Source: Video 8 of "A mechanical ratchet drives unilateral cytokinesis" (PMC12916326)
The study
The first cells of the zebrafish embryo are very large, sit on yolk and divide with a contractile actin band that has open ends instead of a closed ring. The authors combine live imaging, laser cutting, drugs and mechanical measurements to ask how such a band works.

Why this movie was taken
It combines two treatments in one embryo. Cycloheximide, which blocks translation, arrests the cell cycle in interphase of the first division. SbTubA4P, a light-activated microtubule inhibitor, is switched on with 405 nm light at a chosen time during the arrest. Three panels: actin (left, grey), microtubules (middle, grey) and merge (right, actin magenta, microtubules yellow-orange). Elsewhere the paper labels actin with utrophin-mCherry and microtubules with DCX-GFP; these are probably the markers here, but this is not stated for this movie. Each image is a z-projection seen from above, as the icon shows. Clock in minutes; its zero point and the frame interval are not stated. Scale bar 50 µm. The file opens with a title card.

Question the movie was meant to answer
In an embryo held in interphase, what happens to the actin band and the surrounding cytoplasm when the microtubule inhibitor is activated?

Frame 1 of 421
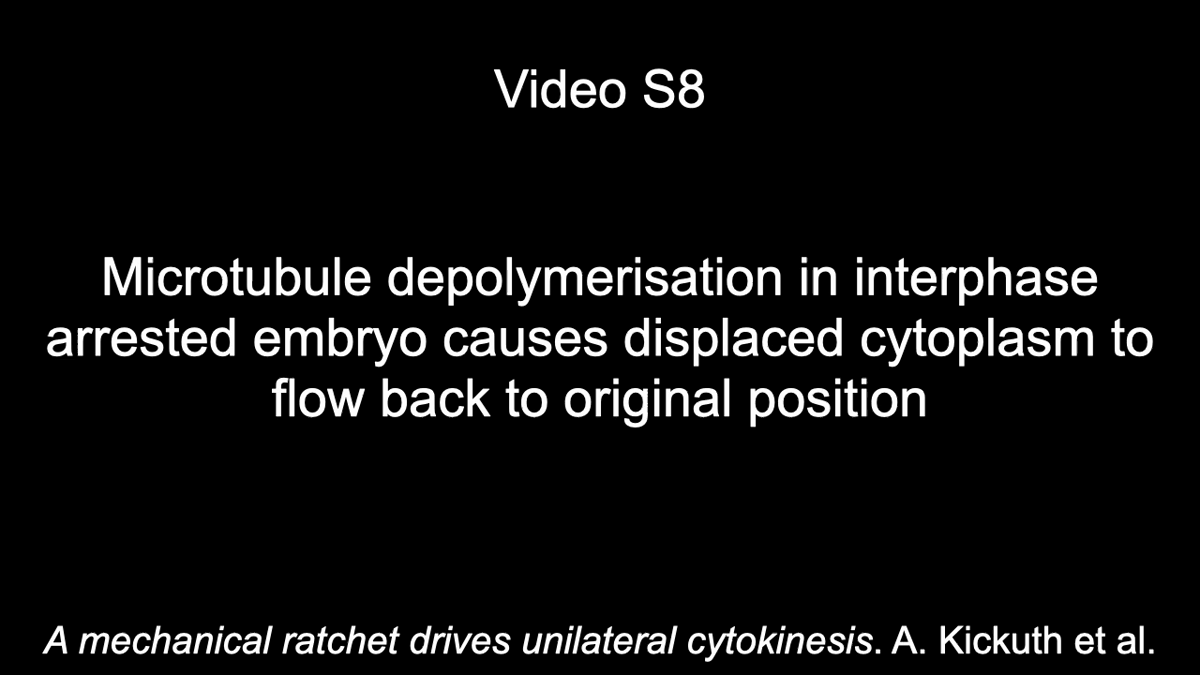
The zebrafish zygote is a single large cell whose cytoplasm sits as a cap, the blastodisc, on a mass of yolk too big to be cut through. In its first division it assembles a contractile actomyosin band across the cap, with open ends rather than a closed ring, so the band cannot pull against itself and must be held by its surroundings. From other work, microtubule asters grow out from the centrosomes after anaphase, help position the furrow, and fill much of the cytoplasm. Such a network probably also stiffens the cytoplasm and anchors the band while it shortens and indents the cell.

The experiment separates these roles. Cycloheximide blocks translation, so new cyclin cannot accumulate and the cell stays in interphase, when asters should be large. Light-activated SbTubA4P then removes microtubules without waiting for the next mitosis. If microtubules hold the band and the deformed cytoplasm in place, both should relax when they are lost; if actin alone holds them, they should stay.

No embryo is visible yet, so the state of its band and asters cannot be judged. The title card gives the authors' conclusion, that displaced cytoplasm flows back, which the coming frames must support.

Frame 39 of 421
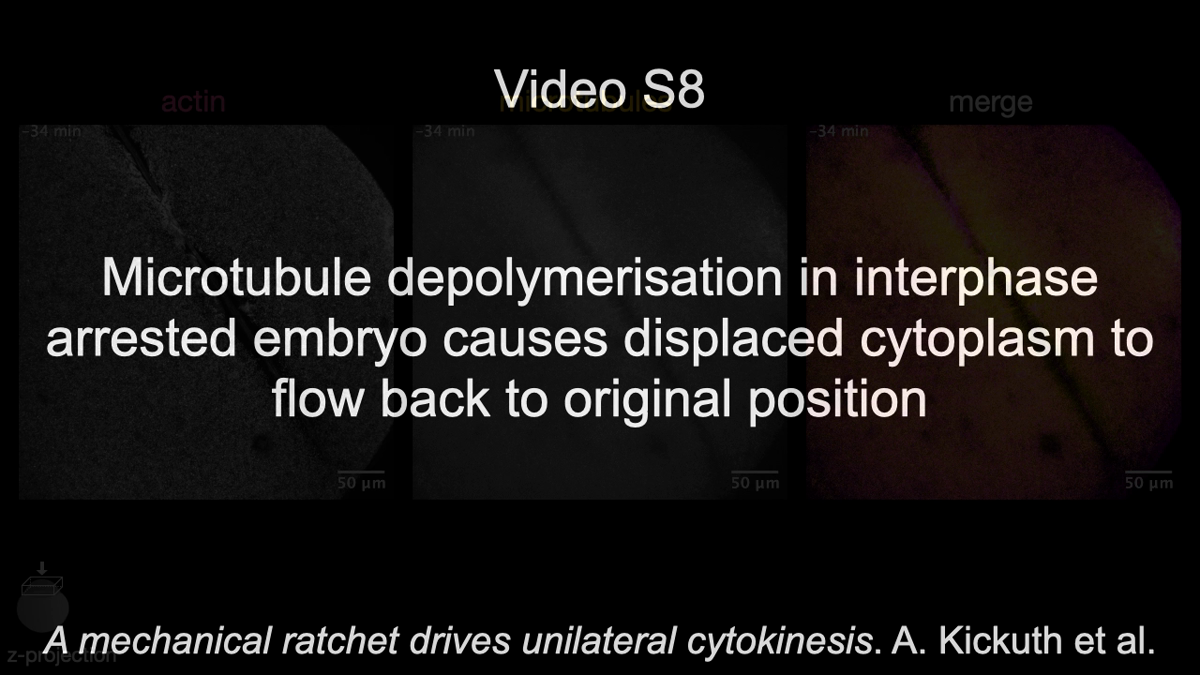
The zygote has already begun to divide: a narrow furrow crosses the blastodisc, with actin lining part of its edge. Both actin and microtubule signals drop out along its middle. In normal zebrafish embryos a microtubule-free zone between the asters marks the initiating furrow (PMC2686166), so the microtubule gap alone need not be a groove. The matching gap in actin suggests that the cortex is also parted or indented there, but a projection from above cannot show how deep it is. Microtubule signal spreads through the cytoplasm on both sides and looks slightly stronger beside the furrow, as expected if interphase asters fill the two halves and press up to the band. Individual microtubules cannot be made out while the image is still fading in.

The clock reads −34 min, so zero probably marks the 405 nm activation of SbTubA4P, and this would be the state with microtubules intact. That gives the baseline: a furrow already formed, which should stay or deepen while microtubules persist. No movement can be judged yet, because this is the first view of the embryo.

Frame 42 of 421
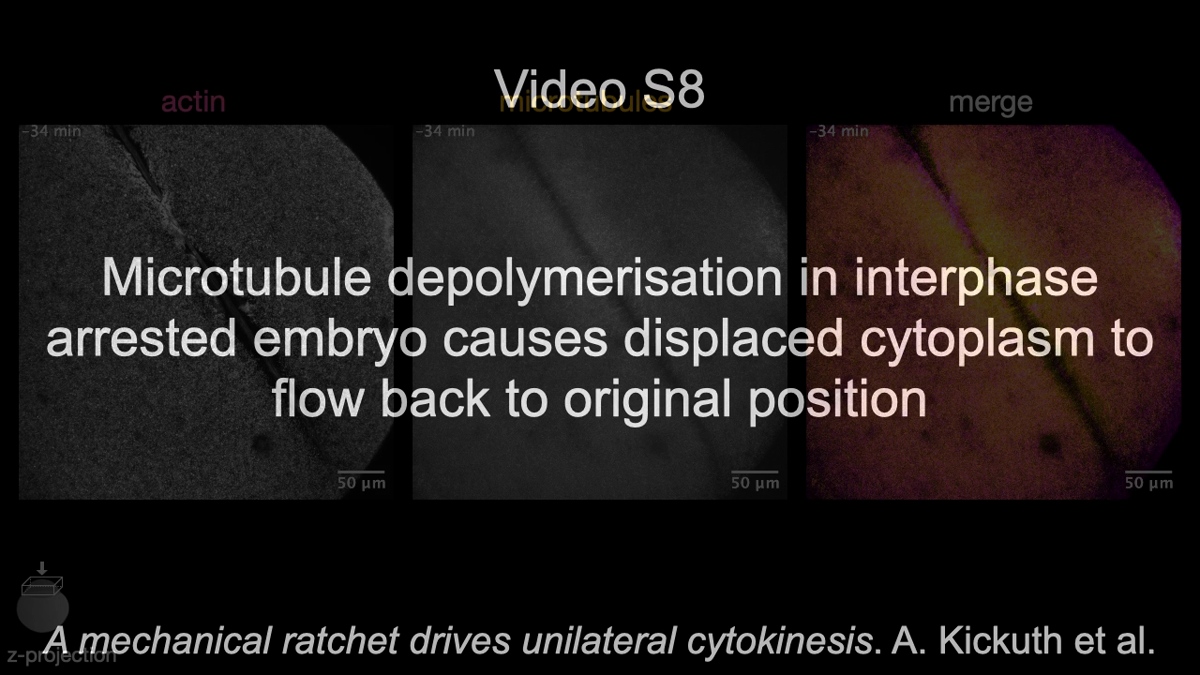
The zygote has not changed: the clock still reads −34 min, and the rising signal is the movie's fade-in, not actin or microtubules assembling. The furrow keeps its width and course.

The clearer view does strengthen one earlier point. Microtubule signal is richest in a broad strip of cytoplasm on each side of the furrow and weaker farther out, so the microtubules are concentrated where the cytoplasm has been displaced. That is where a stiff network could hold the furrow walls apart, though a thicker ridge of piled-up cytoplasm would also look brighter in a projection. Actin is uneven, strongest along one stretch of the furrow edge and faint elsewhere. The band probably lies at the furrow base, partly hidden in this view from above, so its continuity cannot be judged. A few round spots in the cytoplasm exclude both markers and are probably yolk granules or vesicles.

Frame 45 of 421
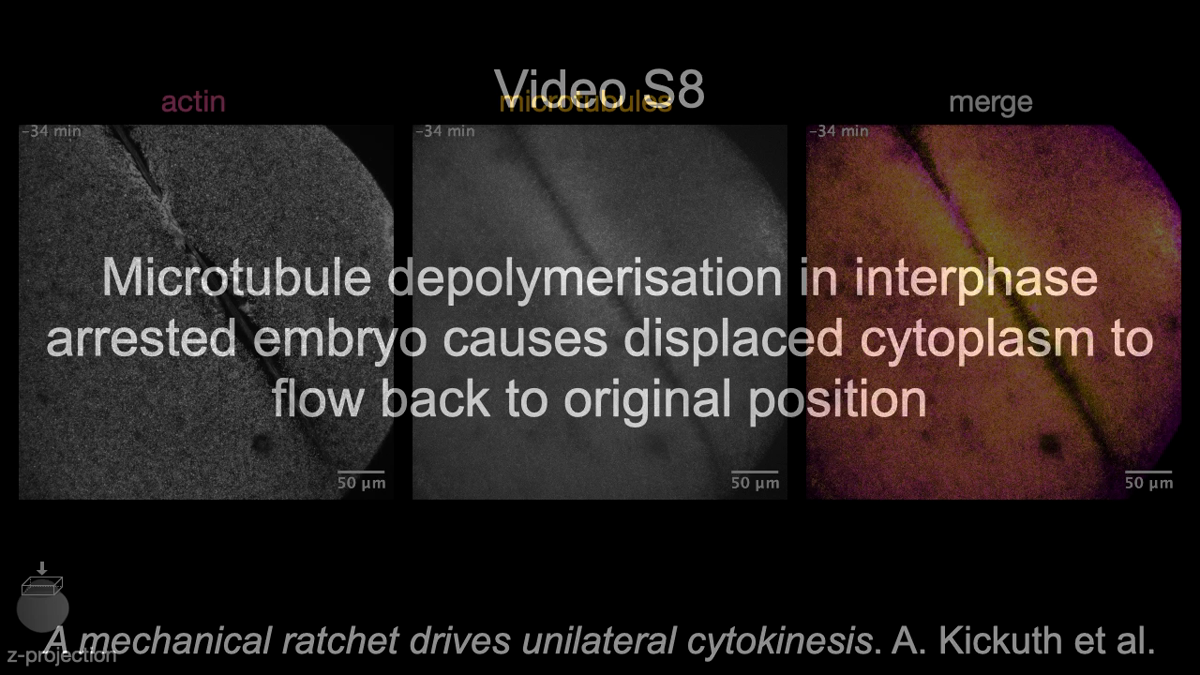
The zygote is still at −34 min and has not changed. Actin and microtubule signals only look stronger because the title is dissolving, so this remains the baseline with microtubules intact.

The clearer view refines the first reading of the furrow. Actin signal drops out sharply along the groove, but some microtubule signal persists there, so the two markers are not lost equally. Microtubule-containing cytoplasm may continue beneath the groove, as expected if the furrow has only partly cut the blastodisc, although out-of-focus light from the bright flanks could give the same haze. Actin along the brightest stretch of the furrow looks ragged and folded rather than like a smooth cable. It is probably cortex gathered on the furrow wall, so it should not be taken for the contractile band itself. At the outer margin of the cell, actin outweighs microtubules, consistent with an actin-rich cortex beyond the densest microtubules.

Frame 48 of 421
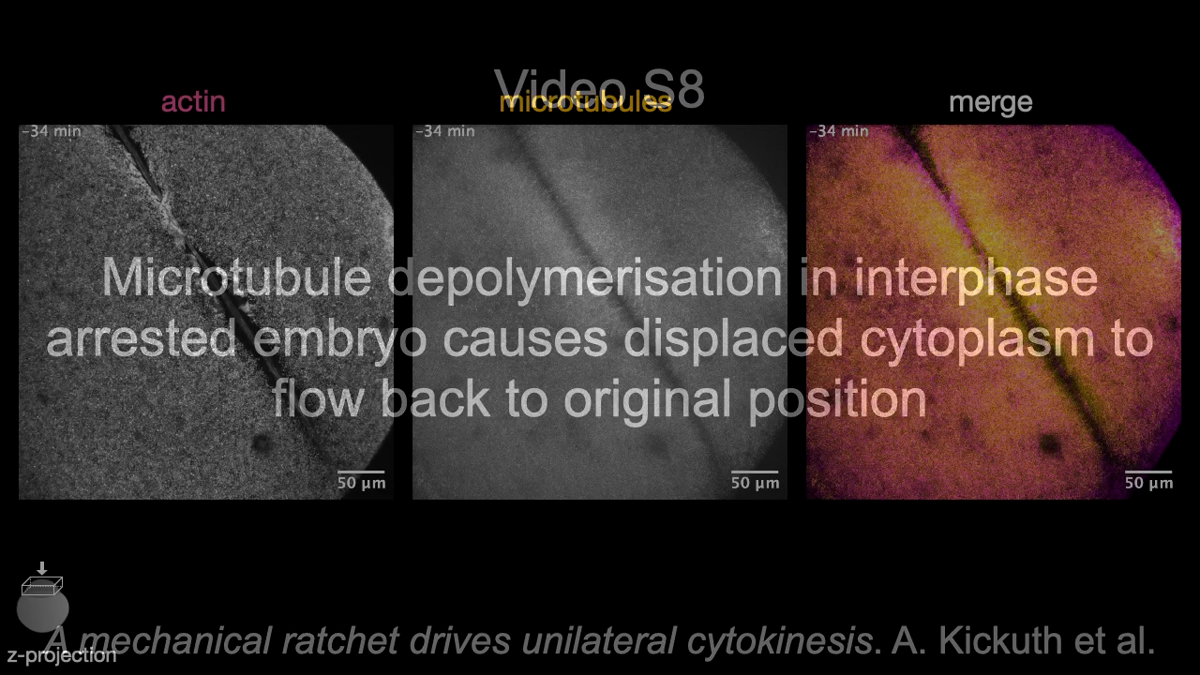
The zygote is still at −34 min and unchanged: the furrow, its ragged actin edge and the marker-free spots all keep their places, and the signals rise only with the fade-in. This remains the state before any visible loss of microtubules, and it says nothing yet about whether the furrow is stable.

One earlier point needs narrowing. Actin does outweigh microtubules along most of the outer margin, but a patch of cytoplasm just inside it on one side of the furrow is also rich in microtubule signal. Microtubules are therefore not concentrated only where the furrow has displaced cytoplasm. The patch could be part of an aster reaching toward the cortex, or simply a thicker region in the projection. The strips flanking the furrow remain compatible with microtubule support of its walls, but their brightness alone cannot show that they bear load; removing the microtubules is the test.

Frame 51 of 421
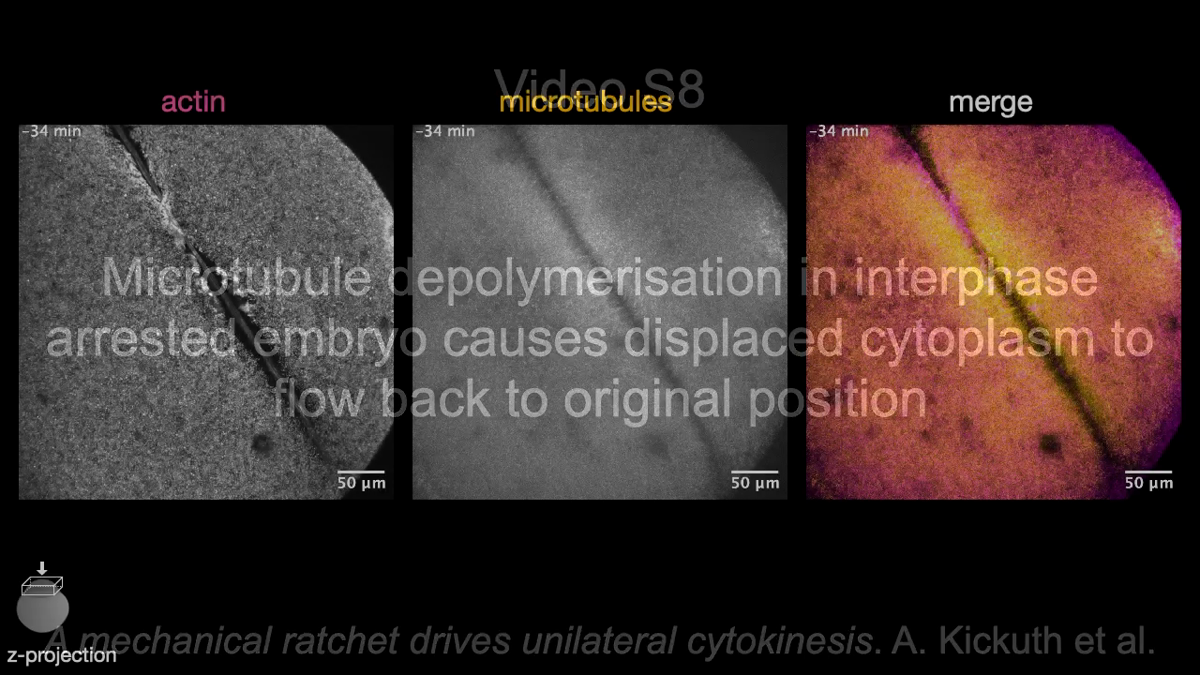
The zygote is still at −34 min, and nothing in it has moved or reorganised. The furrow, its ragged actin edge and the marker-free spots are all in place, and the signals rise only with the fade-in, so this is still the same baseline rather than evidence that the furrow is stable.

The microtubule-rich flanks are not uniform along the furrow. They are broad and strong beside its middle stretch, and thinner toward the end that approaches the cell margin. That would fit microtubules spreading from asters nearer the centre of the blastodisc, with fewer reaching the periphery, although the cap also probably thins toward its edge and would give less projected signal there. If microtubules do hold the furrow walls apart, support may therefore differ along its length, and it will be worth seeing whether the centre and the marginal end respond differently once the inhibitor is active.

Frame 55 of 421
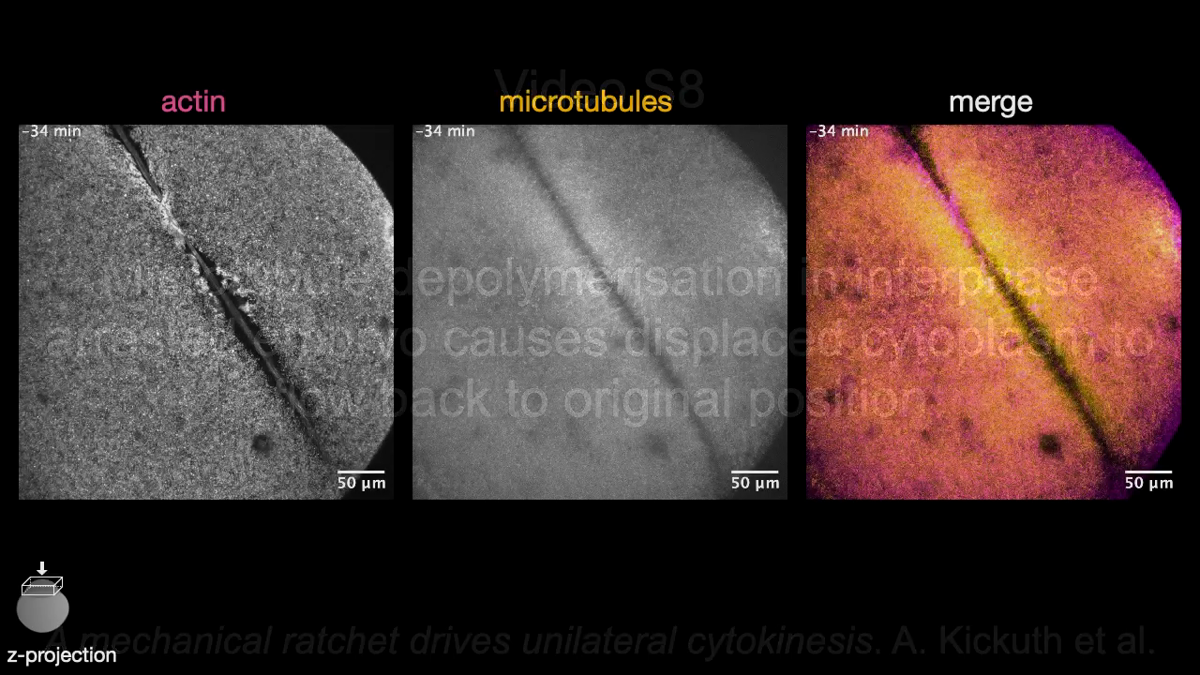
The zygote is still at −34 min and has not changed: the furrow, its flanking microtubules and the marker-free spots stay in place as the title finishes fading, so this is the same baseline and not a test of stability.

With the title nearly gone, the furrow can be compared along its length. In the actin signal the groove is open toward both ends but narrows almost to nothing at the brightest actin stretch, so there the two walls probably lie close together or fold over each other, stacking two cortices in the projection. Where the groove is open, a faint ribbon of actin runs along its floor between two actin-poor strips. It is the best candidate for the contractile band, which is therefore not wholly hidden as I suggested. Small actin-rich clumps stud one wall where the groove reopens; they could be surface folds or protrusions from gathered cortex, but a single time point cannot show which. The groove's width is uneven before any visible loss of microtubules, so later closure should be judged against each stretch's own starting width.

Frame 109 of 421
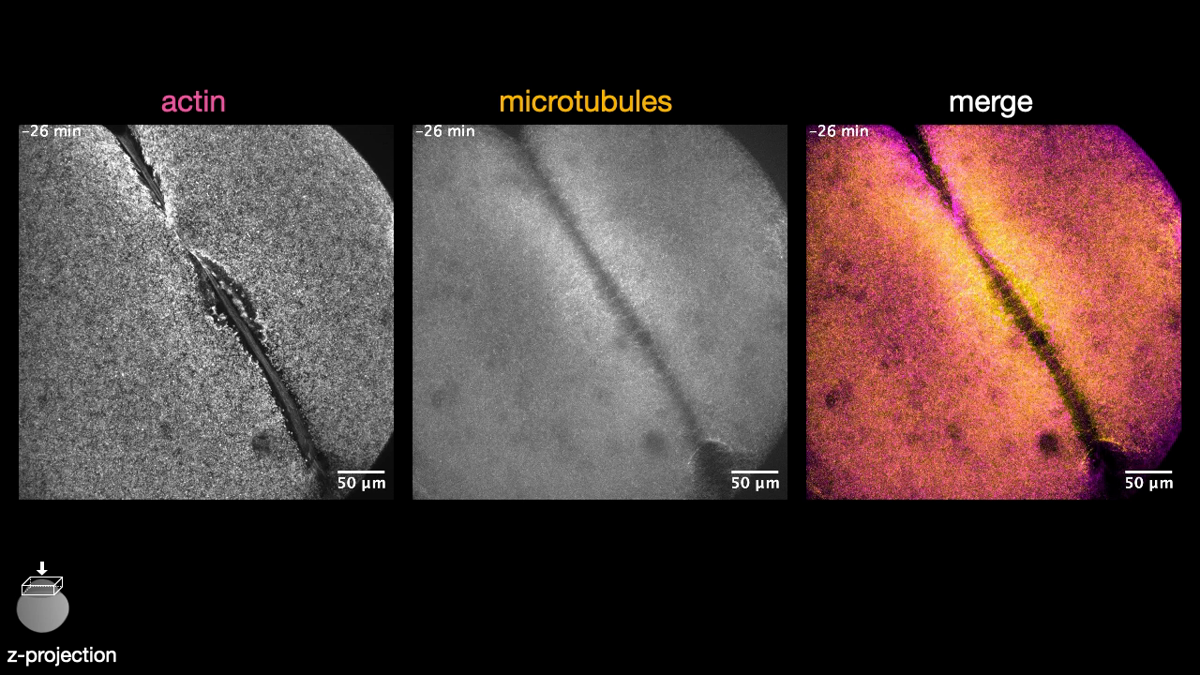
With its microtubules still in place, the zygote keeps cleaving: over eight minutes its furrow cuts further into the cell margin, where a notch appears around −29 min and widens by −26 min. This is the expected direction if an intact network lets the band hold each gain, but it does not yet show that microtubules are needed. Microtubule signal stays strong along the flanks and forms a bright rim with fine strands at the notch, so microtubules reach the deforming edge. The opposite margin also begins to indent by about −28 min, so both ends are being drawn in.

Beside the groove, the cortex on one wall opens into an actin-poor pocket edged and dotted with actin clumps. Microtubule signal persists there, so this is a gap in surface actin rather than a hole in the cytoplasm. In normal zebrafish cleavage, exocytosis is thought to help build the membrane between daughter cells (PMC2686166), so new, actin-poor membrane could explain it; local tearing or retraction of cortex is an alternative.

The actin ribbon on the groove floor persists and stands out more clearly than at −34 min, as expected if it is a band that is still assembled.

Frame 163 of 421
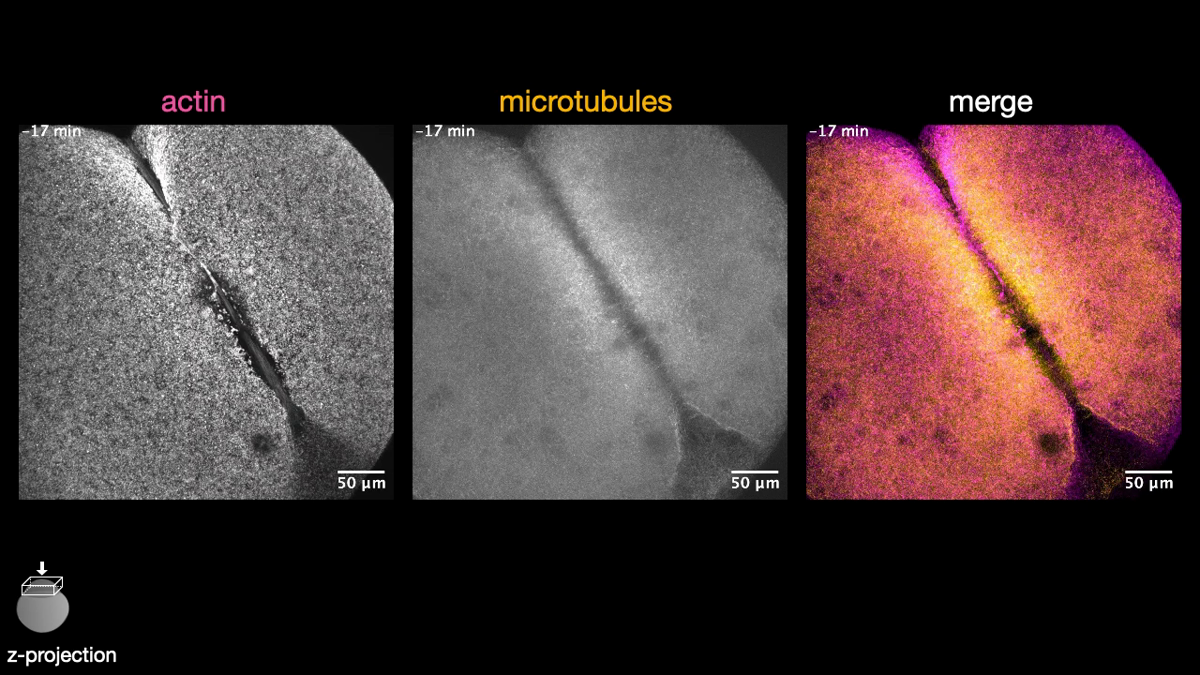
The zygote keeps ingressing with its microtubules intact. The notch at the cell margin advances roughly 30 to 40 µm along the furrow in nine minutes and widens into a broad cleft, while a marker-free spot beside it barely moves, so the cell edge is being drawn in rather than the embryo drifting. The indentation at the opposite margin also deepens, as expected if an open-ended band shortens and pulls in both of its ends.

Microtubule signal stays strong along the flanks and outlines both lips of the cleft. Seventeen minutes without visible aster loss, longer than a typical early cycle, fits interphase arrest, which would leave the band a lasting support.

In the middle, the actin-poor pocket narrows on its original wall, while gaps and clumps now line the other. This weakens steady addition of new membrane on one side; cortex folding as the walls approach is more likely. A thin actin line joins the groove's two open stretches and could be the band or apposed walls.

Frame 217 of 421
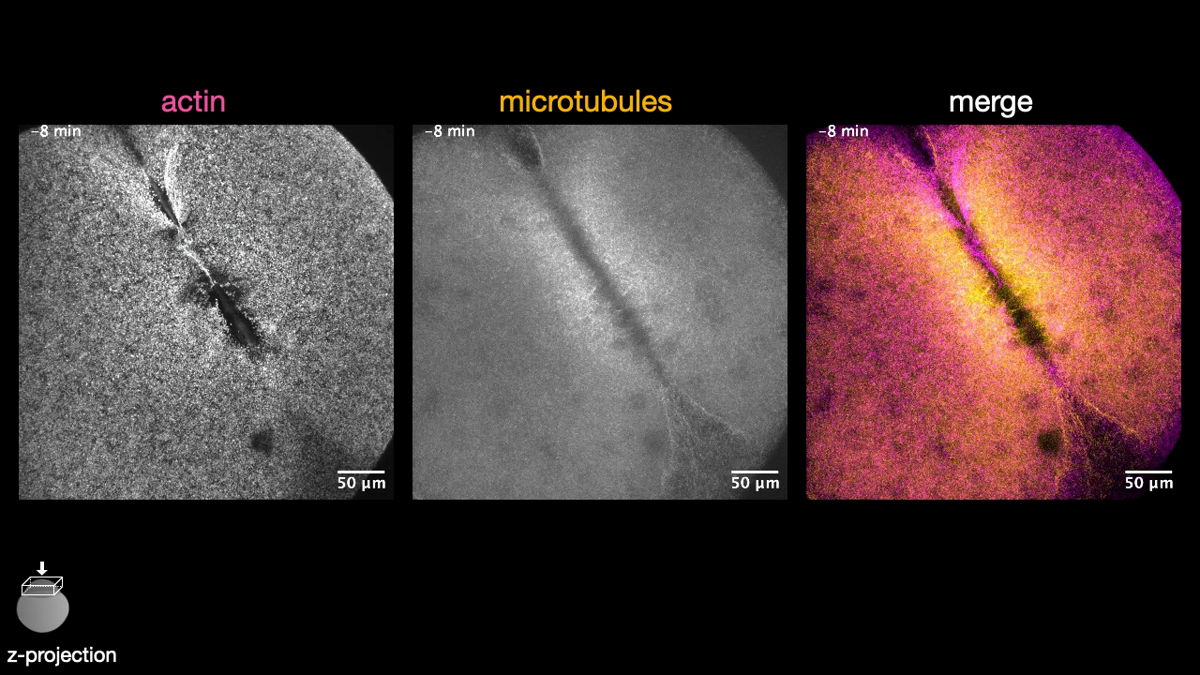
The zygote keeps cleaving with its microtubules still present, but progress now differs along the furrow. At the far end the inward curve has become a deep notch edged with microtubule signal, so both ends of the cell are being drawn in, as expected if the open-ended band is still shortening. From about −13 min its outer mouth is covered over by dim cytoplasm and then by cortex, leaving a microtubule-poor pocket behind it. The first cleft's sharp lips give way to microtubule strands fanning into the dark space. These probably lie in a thin layer of cytoplasm over the yolk, though a change in what the projection captures could contribute.

Between the middle and the first cleft, the open groove shortens by roughly 80 µm and leaves an actin-containing seam, so its walls are probably coming together or being covered. Surface closure therefore starts before the clock's zero and cannot alone signal relaxation later.

Actin-poor cortex now spreads on both walls in the middle, which folding alone explains poorly; my dismissal of new membrane was too strong, and local cortical retraction also remains possible.

